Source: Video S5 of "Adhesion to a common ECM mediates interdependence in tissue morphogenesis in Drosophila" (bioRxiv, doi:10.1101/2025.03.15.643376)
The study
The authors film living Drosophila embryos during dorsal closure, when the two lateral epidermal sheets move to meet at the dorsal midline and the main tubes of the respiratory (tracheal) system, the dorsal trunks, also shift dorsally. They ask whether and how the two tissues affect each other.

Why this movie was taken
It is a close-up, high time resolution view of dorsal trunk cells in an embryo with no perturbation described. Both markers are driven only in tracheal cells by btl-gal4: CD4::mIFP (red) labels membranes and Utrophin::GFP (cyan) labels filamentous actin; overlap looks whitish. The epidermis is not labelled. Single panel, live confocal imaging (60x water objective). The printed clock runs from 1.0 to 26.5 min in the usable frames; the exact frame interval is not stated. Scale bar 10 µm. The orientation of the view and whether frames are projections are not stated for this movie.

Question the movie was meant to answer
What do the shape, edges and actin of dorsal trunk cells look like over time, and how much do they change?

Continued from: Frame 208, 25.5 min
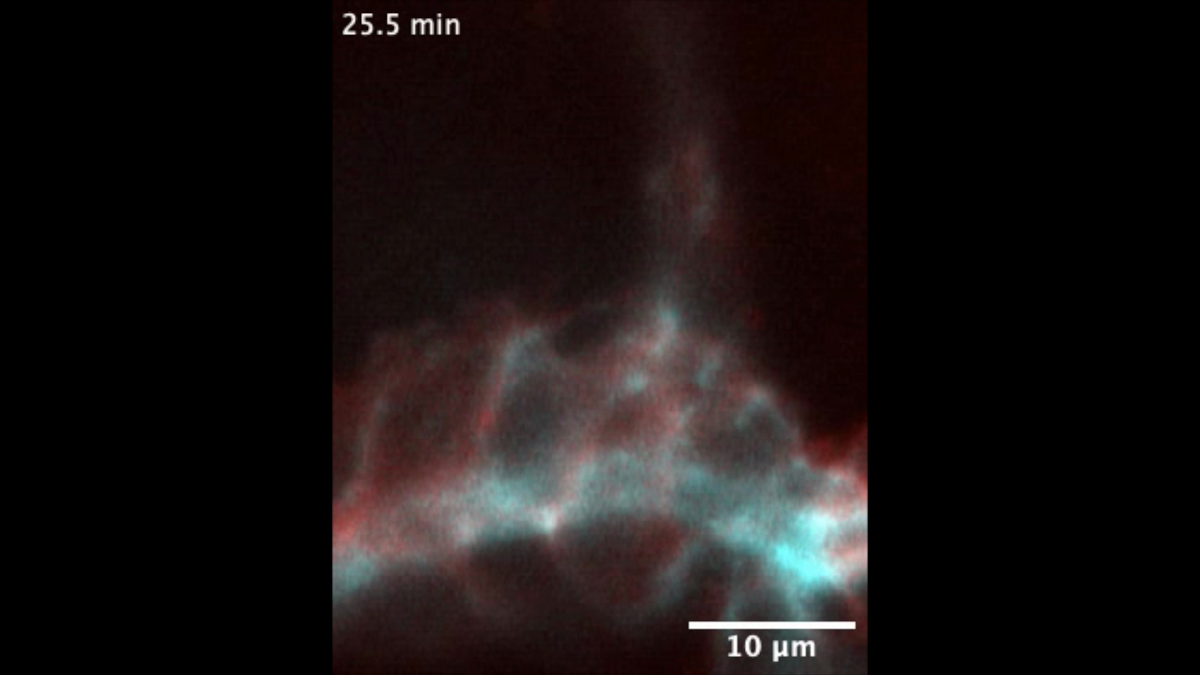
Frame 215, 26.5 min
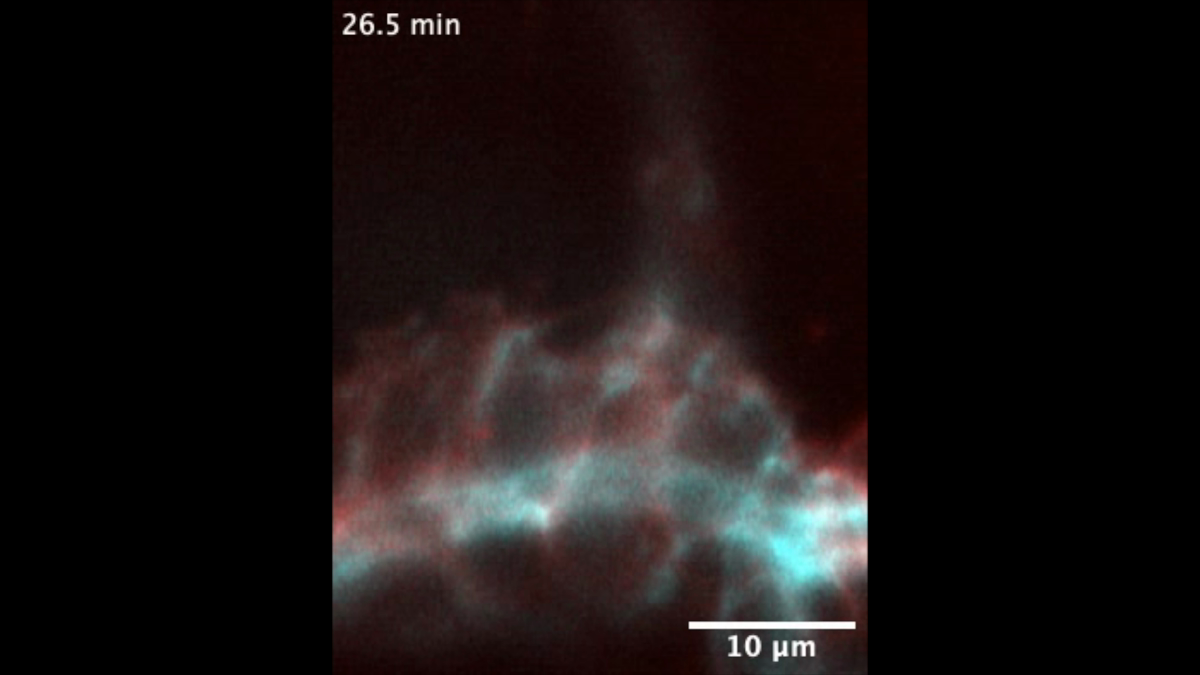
The trunk cells end the movie with the same neighbours and columnar shape, still shifting actin from one contact to another. In the rounded cell across the branch from the gap, the outer arc of Utrophin::GFP fades further while a new focus forms by 26.5 min where its outer margin meets the next cell, perhaps local reinforcement of that junction. Actin also sharpens along the gap-side contact and builds up in part of the probably apical band, although slightly crisper focus may contribute. The trunk shifts by less than 1 µm as a unit.

A faint CD4::mIFP particle moves about 4 µm away from the branch base in a minute, without matching actin. It resembles the earlier mobile fragments, but its carrier remains unknown.

Since 1.0 min the trunk has travelled about 8 µm toward the branch side, yet the cell beside the branch still bears short projections at the same site, its outward edge within about 1 µm of where it began relative to the branch base. Protrusions that last while cortical actin turns over in minutes fit a stable attachment to surrounding tissue better than exploratory crawling. Attachment is a guess: the epidermis is unlabelled, so the view cannot show what they touch or whether they transmit force.

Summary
The dorsal trunk behaves as a cohesive epithelial tube: its columnar cells keep their neighbours while remodelling cortical actin. From 1.0 to 26.5 min, trunk and branch base move together by about 8 µm toward the side from which the branch extends (roughly 0.3 µm/min) and by about 6 µm along the trunk. If this is a dorsal branch, that fits dorsal displacement, but embryo drift is not excluded. Short, thin projections persist on the outward, probably basal, edge, chiefly on one cell beside the branch base. They stay at the same site relative to the branch throughout and never broaden.

Utrophin::GFP rises and falls over one to a few minutes at individual contacts: the gap-side contact at 5–7 and 23.0 min, a stepped contact below the branch base until 11.0 min, and the outer margin of a rounded cell at 20–24 min. An actin-rich inner band, clear from about 11.5 min as the optical plane changes, resolves by 13 min into two strands that probably flank the lumen. A dense actin block spans this band. It is fixed relative to the trunk and is carried into view; it may be a segment fusion site. The branch rocks about its base by roughly 2 µm, upright near 11.5 min, leaning by 14.5 min and upright again by 22 min. A membrane-rich structure crosses a cell boundary at 15.5–16.0 min and is clear of the trunk by 17.5 min.

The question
The trunk cells are columnar, with uneven outward edges bearing projections of at most a few micrometres, best seen at 1.0–4.5, 12.0 and 17–22 min. They change little: individual projections last at least 5 min, the protrusive site lasts the whole movie, and its edge stays within about 1 µm of its place while the trunk travels 8 µm. No lamellipodium appears. Actin is much more dynamic than cell shape, concentrating at contacts, the gap margin and the probably apical band. The movie answers the descriptive question clearly for this small group of cells: the protrusions are stable. Soft focus at 8–10 and 24–26.5 min hides the fate of single projections, and protrusions outside the plane would be missed. Stable protrusions argue against crawling by rapid protrusion and fit attachment to a neighbouring tissue, but they do not by themselves separate holding on from being carried along.

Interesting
1. The cell beside the branch keeps a protrusive outward edge for 26 min while its cortical actin turns over. It could anchor the trunk to unlabelled epidermis or matrix. A pointed process near a branch base also persists in the authors' two-tissue movie, and in their laser-cutting movie one cut through a similar edge was followed by retraction of the adjoining edge by about 1.5–2 µm within 50 s, suggesting tension in that example. I am confident of the persistence, moderately of attachment. Test by labelling epidermis, integrin and matrix, and by removing integrin from trachea.

2. A CD4::mIFP-rich structure lacking matching Utrophin::GFP crosses between cells, then leaves (14.5–19.0 min) at about 4–5 µm/min; fainter particles appear later. Macrophages could be carrying tracheal debris, although this is faster than their reported average of about 2.8 µm/min (PMC5695906). The movement is certain, the carrier a low-to-moderate-confidence guess. Test by labelling macrophages and an acidic-compartment marker, then removing macrophages.

3. A gap beside the branch base persists and lengthens late (18–26 min), while the actin strand along its margin strengthens and fades (21.5–25 min). It could be a tension-bearing edge or an attachment around an unlabelled cell. I am confident that the gap persists, not about its mechanics. Test by labelling all membranes, imaging myosin and measuring recoil after laser cutting.

